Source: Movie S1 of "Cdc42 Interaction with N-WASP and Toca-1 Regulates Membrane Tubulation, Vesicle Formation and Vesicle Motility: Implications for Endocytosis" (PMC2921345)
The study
The authors express fluorescently tagged Toca-1 (a protein with an F-BAR domain, a Cdc42 binding site and an SH3 domain) and N-WASP (an activator of actin nucleation that binds Cdc42) in cultured mammalian cells. They image the cells and test how the two proteins and Cdc42 act together at membranes.

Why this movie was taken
It is part of the basic description of live cells expressing both proteins. A CHO cell was transfected with mRFP-Toca-1 (red) and GFP-N-WASP (green) and filmed about 24 h later on a confocal microscope; yellow means both signals in the same place. There is no separate membrane or actin marker. The paper calls the labelled structures followed here vesicles. Single merged panel; the two channels were taken one after the other for each frame. 29 frames, 10 s apart, clock printed from 0 to 4 min 40 s; live imaging at 37°C. Scale bar 10 µm.

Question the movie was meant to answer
Where are the two proteins in the cell, and how do the structures carrying them behave over a few minutes?

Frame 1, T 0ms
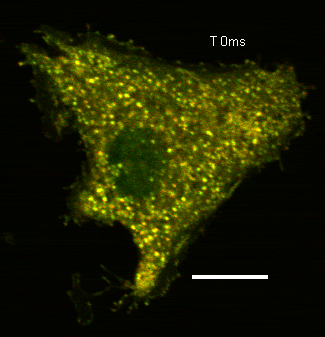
Toca-1 and N-WASP link membranes to actin assembly. From other work, Toca-1's F-BAR domain binds and bends membrane, its SH3 domain holds N-WASP's proline-rich region, and both proteins bind active Cdc42, N-WASP far more tightly (PMC4919469). Together these contacts open autoinhibited N-WASP, which then drives the Arp2/3 complex to nucleate branched actin. The movie asks where this pair sits in a living cell, and whether the structures carrying it stay put, travel or turn over within minutes.

At the start, this spread CHO cell already holds much of both proteins on hundreds of puncta throughout the cytoplasm, about half a micrometre or less across and so near the resolution limit. They crowd the narrow tail and the cytoplasm beside the nucleus. Most carry both mRFP-Toca-1 and GFP-N-WASP, though the ratio varies; slight offsets could reflect vesicle movement between the sequential channels. A hazier signal between them is probably soluble protein or unresolved vesicles. The indented nucleus keeps N-WASP at roughly 60% of the cytoplasmic signal but Toca-1 at only about a third, part of which may be out-of-focus light, so the two are not always paired. The thin margins are dimmer, with small puncta along short projections and fine fibres by the tail, probably retraction fibres. Co-localization alone shows neither direct binding nor actin nucleation, and overexpression may increase the number of puncta.

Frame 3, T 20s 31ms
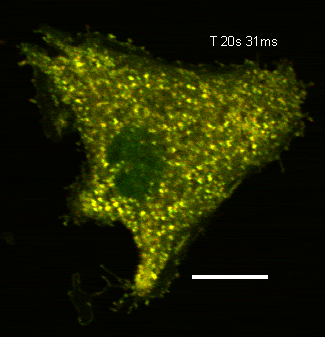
The vesicles carrying Toca-1 and N-WASP are mobile or short-lived: within 20 s the pattern of puncta through the cytoplasm is almost wholly redrawn, while the nucleus, cell outline and puncta on the marginal projections and tail fibres hold nearly still. The rearrangement therefore belongs to the cell interior and is not drift or crawling of the whole cell. Most puncta still carry both proteins, so the pair probably moves or assembles together. Their overall abundance and their crowding in the tail and beside the nucleus also persist, as in a population in steady state.

Neighbours sit only about a micrometre apart and already differ after 10 s, so single vesicles cannot be followed with confidence. Motor-driven runs, actin-based propulsion and confined diffusion could all carry a vesicle that far; so could vesicles leaving the optical section, or coats assembling and dispersing. No consistent direction or actin tail can be read from this interval.

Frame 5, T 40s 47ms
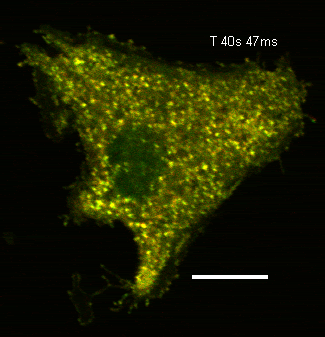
The Toca-1/N-WASP vesicles keep rearranging without visibly changing their overall distribution. After 10 s part of the pattern is still recognizable, and after 20 s it is nearly all gone, which fits vesicles shifting by a few tenths of a micrometre per frame as well as some turnover. The tail tip and the cytoplasm beside the nucleus remain crowded, and no net flow toward the nucleus or the edge is apparent.

In the dense group on the near side of the nucleus, two bright puncta lie within about half a micrometre of the same places from 30 to 40 s, and another stays close to the nuclear border. These may be the same vesicles moving little, but in so crowded a region a bright neighbour often lies that close by chance, so tethering cannot be claimed.

At one projection tip, Toca-1 and N-WASP now appear side by side. The tip probably moved between the sequential channels, so this need not mean the proteins separated.

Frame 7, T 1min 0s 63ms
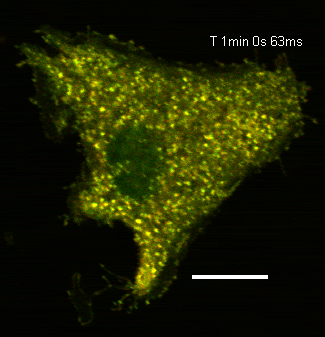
Toca-1 and N-WASP continue to turn over or move as a pair in the cell interior. A bright punctum between the nucleus and the opposite edge is lost by 50 s, while two others stand out nearby where there was no such pair before. By 60 s they have dimmed, shifted or left the section. New or relocated puncta still carry both signals, and the crowding in the tail and around the nucleus is unchanged, so gains and losses seem to balance.

One punctum at the nuclear border stays within about half a micrometre from 40 to 60 s, which fits confinement there, perhaps by crowding against the nucleus. The two bright neighbours suggested earlier as tethered cannot be matched convincingly by 60 s, so that evidence for lasting tethering is weaker.

At the projection tip, the side-by-side Toca-1 and N-WASP signals are largely gone by 50 s, supporting tip movement between channels over protein separation.

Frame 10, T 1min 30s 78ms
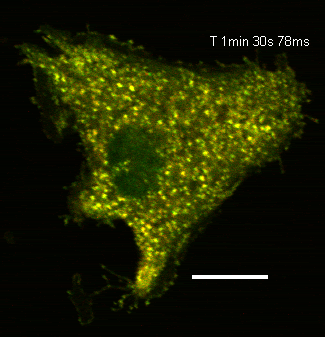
The Toca-1/N-WASP vesicles go on exchanging places or turning over while the population holds steady. A prominent punctum at the base of the tail is gone by 1 min 10 s, and two bright ones stand out between the nucleus and the upper edge at 1 min 30 s where no such pair was present at 1 min. Both proteins appear in the lost and new structures, so the pair probably travels or assembles together.

The nuclear indentation stays occupied throughout, although its puncta shift slightly. It is probably a pocket of cytoplasm where vesicles are confined, rather than a stable attachment site. The punctum followed at the nuclear border dims by 1 min 10 s and cannot be matched securely afterwards, so its confinement may be brief.

At 1 min 20 s a streak roughly a micrometre long appears beside the nucleus, then is not evident 10 s later. It could be a moving vesicle, aligned neighbours or a short membrane tubule of the kind F-BAR proteins form in other cells; one frame cannot decide.

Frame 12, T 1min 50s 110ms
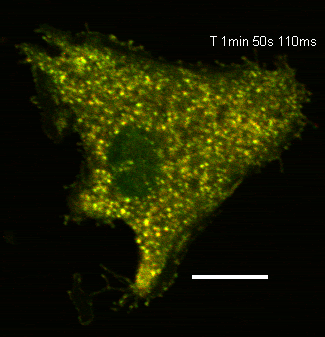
The Toca-1/N-WASP vesicles keep exchanging places or turning over, but some may linger locally. The bright pair between nucleus and upper edge no longer stands out by 1 min 40 s, so their prominence lasted about 10 s or less. By contrast, two puncta beyond the far side of the nucleus keep similar positions from 1 min 30 to 1 min 40 s before the match is lost, as vesicles that move only slightly in 10 s would. Where the concave edge meets the tail, bright puncta recur within about half a micrometre in all three frames, but vesicles are so dense there that replacement by neighbours explains this as well as confinement.

The nuclear indentation stays occupied, and the overall distribution is unchanged, still in balance. At the projection tip opposite the nucleus, Toca-1 now outweighs N-WASP, although N-WASP is still present along the projection. The tip has also shifted, so movement between channels is likelier than loss of N-WASP.

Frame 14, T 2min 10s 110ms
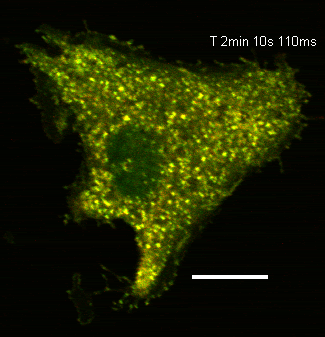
Toca-1 and N-WASP vesicles keep rearranging locally while their overall distribution stays balanced. Above the nucleus, two neighbouring puncta seen at 2 min probably remain within about half a micrometre at 2 min 10 s, and a third site about a micrometre away brightens where a dimmer pair sat 10 s earlier. In the nuclear indentation, a short row of puncta becomes a hooked cluster near its inner end, which fits movement within a confined pocket but could also be a bending tubule or replacement. Many puncta stand out slightly more sharply at 2 min 10 s while the tail fibres fade a little, so a small focus change could explain this without more protein recruitment.

At the edge opposite the nucleus, a thin projection grows outward by at least a micrometre from 1 min 40 s, reaching the limit of the field at 2 min 10 s. Its two proteins are nearly balanced at 2 min, then Toca-1 outweighs N-WASP about twofold at 2 min 10 s, though faint N-WASP runs along it. The same projection had an N-WASP excess at 30 s, and an imbalance that comes, goes and reverses is best explained by movement between the sequential channels.

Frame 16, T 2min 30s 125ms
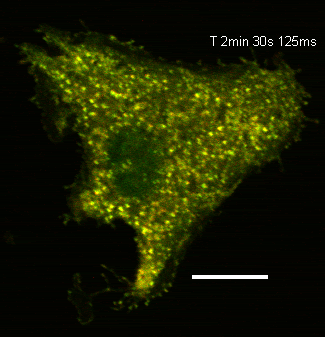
Toca-1 and N-WASP keep changing places together, and one structure here probably moves and then elongates. A bright punctum above the nucleus lies about a micrometre closer to it at 2 min 20 s, and by 2 min 30 s a streak roughly 1.5 µm long carrying both proteins occupies nearly the same spot. If it is the same structure, a short F-BAR-coated tubule is possible, since tubules carrying this pair appear near the coverslip in another cell of this study, but aligned or touching vesicles would look similar. The bright puncta beside it and farther along the upper side of the nucleus have dimmed or shifted by 2 min 20 s.

In the nuclear indentation, the hook breaks into separate puncta and then dims, as rearranging vesicles or a tubule that breaks up would. The tail stays crowded.

The projection opposite the nucleus now shows both proteins in balance. Its Toca-1 excess 10 s earlier was therefore brief, as expected from sideways motion between channels.

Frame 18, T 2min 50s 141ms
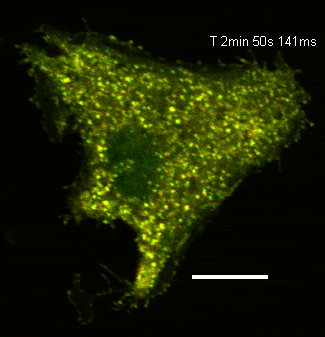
The Toca-1/N-WASP vesicles continue their fast local exchange, and the possible tubule above the nucleus proves brief. By 2 min 40 s the streak has given way to separate puncta near the same place. Either vesicles had briefly lined up, or a short F-BAR-coated tubule broke into vesicles; in TIRF recordings of this pair, tubules and vesicles are described as interconverting, so neither reading is favoured here. By 2 min 50 s two bright puncta carrying both proteins stand out on the far upper side of the nucleus, where only dimmer signal was present 10 s before; they may have arrived, entered the section or gained coat.

A gap about a micrometre wide on the far side of the nucleus stays nearly fixed while the puncta around it change. An unlabelled organelle probably occupies it and excludes vesicles.

The projection opposite the nucleus shortens by roughly 0.7 µm over 20 s. Its tip has a Toca-1 excess at 2 min 40 s and an N-WASP excess at 2 min 50 s. Such a reversal within 10 s favours motion between channels over late N-WASP recruitment.

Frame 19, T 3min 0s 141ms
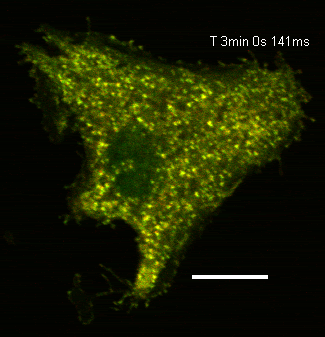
Toca-1 and N-WASP again rearrange together on vesicles, with no visible change in their overall distribution. Both bright sites on the far upper side of the nucleus can still be matched within about half a micrometre: one punctum has shifted by about that much and looks elongated, while the other has become a dimmer close pair. This suggests that many vesicles move only a few tenths of a micrometre in 10 s, and that apparent loss can be a small move, a split or a change of focus.

At the upper nuclear border, a beaded streak nearly 2 µm long carrying both proteins lies where several separate puncta sat 10 s earlier. Vesicles lining up would explain it, as would a short tubule. The nuclear indentation and the tail stay occupied, so local exchange still balances.

The projection opposite the nucleus changes position and now shows largely overlapping Toca-1 and N-WASP, while another thin projection on the upper edge swings by roughly half a micrometre. Such rapid swinging supports motion between channels as the cause of the earlier mismatches at the tip.

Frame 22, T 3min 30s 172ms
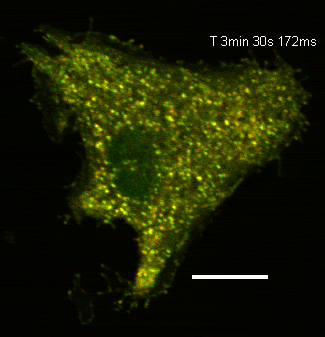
A few Toca-1/N-WASP vesicles can now be followed for longer, and one probably travels rather than staying tethered. On the far upper side of the nucleus, the bright punctum carried over from 2 min 50 s keeps both proteins through 3 min 20 s while creeping steadily in one direction, about a micrometre in 30 s, and is no longer bright there at 3 min 30 s. If it is one vesicle, it moves at about 0.03 to 0.04 µm per second. Another stays close to the far nuclear border from 3 min 10 s onward, shifting less than a micrometre along it, which fits confinement, though repeated arrival at one site would look the same.

Elsewhere exchange continues: by 3 min 10 s the streak at the upper nuclear border has become separate puncta, as aligned vesicles or a fragmenting tubule would. In the nuclear indentation, puncta rearrange, then keep a similar short row from 3 min 20 to 3 min 30 s. The tail stays crowded, so the overall distribution remains balanced.

The margin changes as well. The projection opposite the nucleus retracts by nearly a micrometre to a stub, while a new thin one carrying both proteins starts to grow beside it.

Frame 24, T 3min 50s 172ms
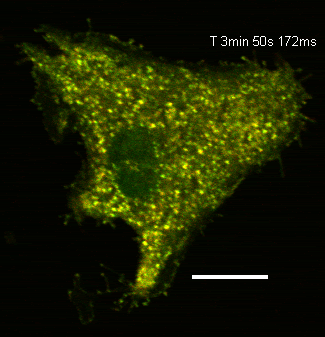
Most Toca-1/N-WASP vesicles still rearrange within 10 to 20 s, and evidence for lasting local confinement stays weak. Just above the nucleus, toward its far side, a cluster of puncta 1 to 2 µm across carries both proteins at 3 min 40 and 3 min 50 s. Bright signal has been near this place for some 50 s, but vesicles are so dense that about four in ten places in the cytoplasm would keep a bright punctum that near for as long, so several vesicles passing through is a sufficient explanation. In the nuclear indentation, a similar short row persists, where the narrow pocket makes confinement more plausible. The punctum followed along the far nuclear border dims by 3 min 40 s and cannot be matched securely.

Beyond that border, the small vesicle-poor gap remains while two bright puncta stand out nearby at 3 min 50 s, consistent with an organelle that vesicles move around.

At the edge opposite the nucleus, the projection that had retracted to a stub grows out again by about 0.8 µm in 20 s, and the new one beside it remains extended. Both carry Toca-1 and N-WASP, so the pair is present on projections as they extend.

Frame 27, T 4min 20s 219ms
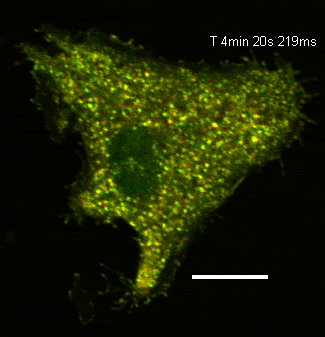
Toca-1 and N-WASP keep exchanging together on vesicles, and bright signal returns to several crowded places. At the upper nuclear border, a bright punctum carrying both proteins fades by 4 min, then an elongated one stands there at 4 min 10 s and a short row at 4 min 20 s. This favours successive arrivals or local rearrangement over one permanently tethered vesicle, though focus could contribute. The cluster just above the nucleus also weakens, then brightens again, as vesicles passing through a crowded region would. Beside it a vesicle-poor gap stays nearly fixed, as does the gap beyond the far nuclear border; these gaps last far longer than any punctum, so unlabelled organelles probably fill them and vesicles move around them.

In the nuclear indentation, the short row persists loosely, then forms a branched group, which fits rearrangement in a confined pocket.

The margin is remodelling. A thin projection on the upper edge shortens over 4 min and 4 min 10 s and is gone by 4 min 20 s, so it retracts. At the edge opposite the nucleus a further projection grows out beside the earlier two, carrying both proteins. The tail remains crowded, and the overall distribution stays nearly balanced.

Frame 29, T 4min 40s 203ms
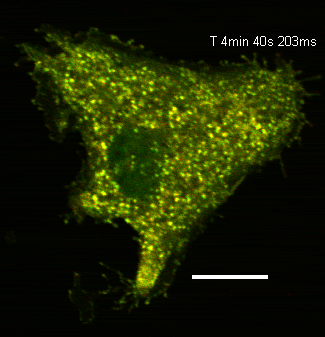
Toca-1 and N-WASP finish much as they began, exchanging together on vesicles within 10 to 20 s while their overall distribution stays nearly balanced. Only the crowd on the near side of the nucleus has thinned, by about a tenth since the start, and overall Toca-1 signal has dropped by about a tenth while N-WASP has not, probably by bleaching. At the upper nuclear border, the short row becomes a streak nearly 2 µm long at 4 min 30 s, then a dimmer, uneven group by 4 min 40 s; aligned vesicles or a brief tubule that fragments would both do this. The cluster just above the nucleus loosens, then gathers into a bright group about 1.5 µm across, with the vesicle-poor gap still beside it. In the nuclear indentation, the branched group thins and then forms a short column.

At the edge opposite the nucleus, one projection retracts while two others lengthen to about 2 µm, all carrying both proteins, so the cell keeps extending and withdrawing thin projections.

Over 4 min 40 s, the cell maintains a nearly steady population of vesicles carrying both proteins, most of which rearrange quickly. In another cell of this study, actin trails moving Toca-1 vesicles, so actin propulsion is a likely cause here; without actin and membrane markers this movie cannot show it.

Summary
Toca-1 binds curved membrane through its F-BAR domain and N-WASP through its SH3 domain. In other work, the pair works with active Cdc42 to switch on Arp2/3-driven actin assembly (PMC4919469). Here both proteins already occupy hundreds of vesicles throughout the cytoplasm at 0 s, densest in the tail and beside the nucleus. About half of the fine pattern is lost after 10 s and nearly all after 20 s, while cell outline, nucleus and tail fibres hold nearly still, so the vesicles move or turn over independently of the cell. Gained and lost puncta usually carry both proteins. Overall distribution stays nearly balanced to 4 min 40 s, except that the crowd on the near side of the nucleus thins by about a tenth.

Lasting local confinement is not established: bright signal recurs at places such as the one above the nucleus from about 3 min, but little more than crowding predicts. One bright punctum probably creeps about a micrometre between 2 min 50 s and 3 min 20 s. The nuclear indentation stays occupied and a few vesicle-poor gaps stay fixed. Brief streaks, as at 2 min 30 s, resolve into separate puncta, which fits aligned vesicles or short tubules breaking up. Thin marginal projections carrying both proteins extend, swing and retract by a micrometre or more within tens of seconds.

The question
The movie answers it partly. Location is clear: Toca-1 and N-WASP largely share small cytoplasmic puncta in every frame, whereas the nucleus keeps relatively more N-WASP than Toca-1. Behaviour is clear for the population: comparing 0, 10 and 20 s shows rapid rearrangement, and 0 s against 4 min 40 s shows a nearly stable distribution. Individual behaviour is mostly unresolved. Puncta sit about 0.8 µm apart and many change within one 10 s interval, so movement, focus changes and coat turnover cannot be cleanly separated. A companion movie of another cell, taken every 2.3 s with labelled actin, shows Toca-1 vesicles moving at about 0.04 µm per second with actin mostly behind them. That is about 0.4 µm in 10 s, enough to redraw much of the pattern here, so movement is the likelier main cause. Without membrane and actin markers, this movie itself cannot confirm vesicle identity, direct binding or actin propulsion.

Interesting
1. N-WASP in the nucleus reaches about 60% of its cytoplasmic signal, Toca-1 only about a third, so a pool of N-WASP probably exists apart from Toca-1. Nuclear N-WASP is known in other cells (PMC6768844). I am fairly sure of the difference, less of its source: cleaved GFP and out-of-focus light are possible. Blotting for free GFP, staining endogenous N-WASP and blocking nuclear export would test it.

2. Thin projections opposite the nucleus carry both proteins and cycle: one extends by at least a micrometre from 1 min 40 to 2 min 10 s, retracts to a stub by 3 min 20 s and regrows by 4 min. Toca-1 and N-WASP may help build them, but this is a guess. Tip mismatches go both ways (Toca-1 excess at 2 min 10 s, N-WASP excess at 2 min 50 s), so motion between sequential channels explains them well. Simultaneous two-channel imaging with membrane and actin markers, and loss of either protein, would test a role.

3. Brief streaks 1.5 to 2 µm long carry both proteins and give way to puncta within 10 s (2 min 30 s, 3 min, 4 min 30 s). They may be F-BAR-coated tubules that break into vesicles, since tubules appear in a companion TIRF movie of the same pair, or vesicles in line. The streaks are certain; the cause is open. Faster imaging with a membrane marker would decide.

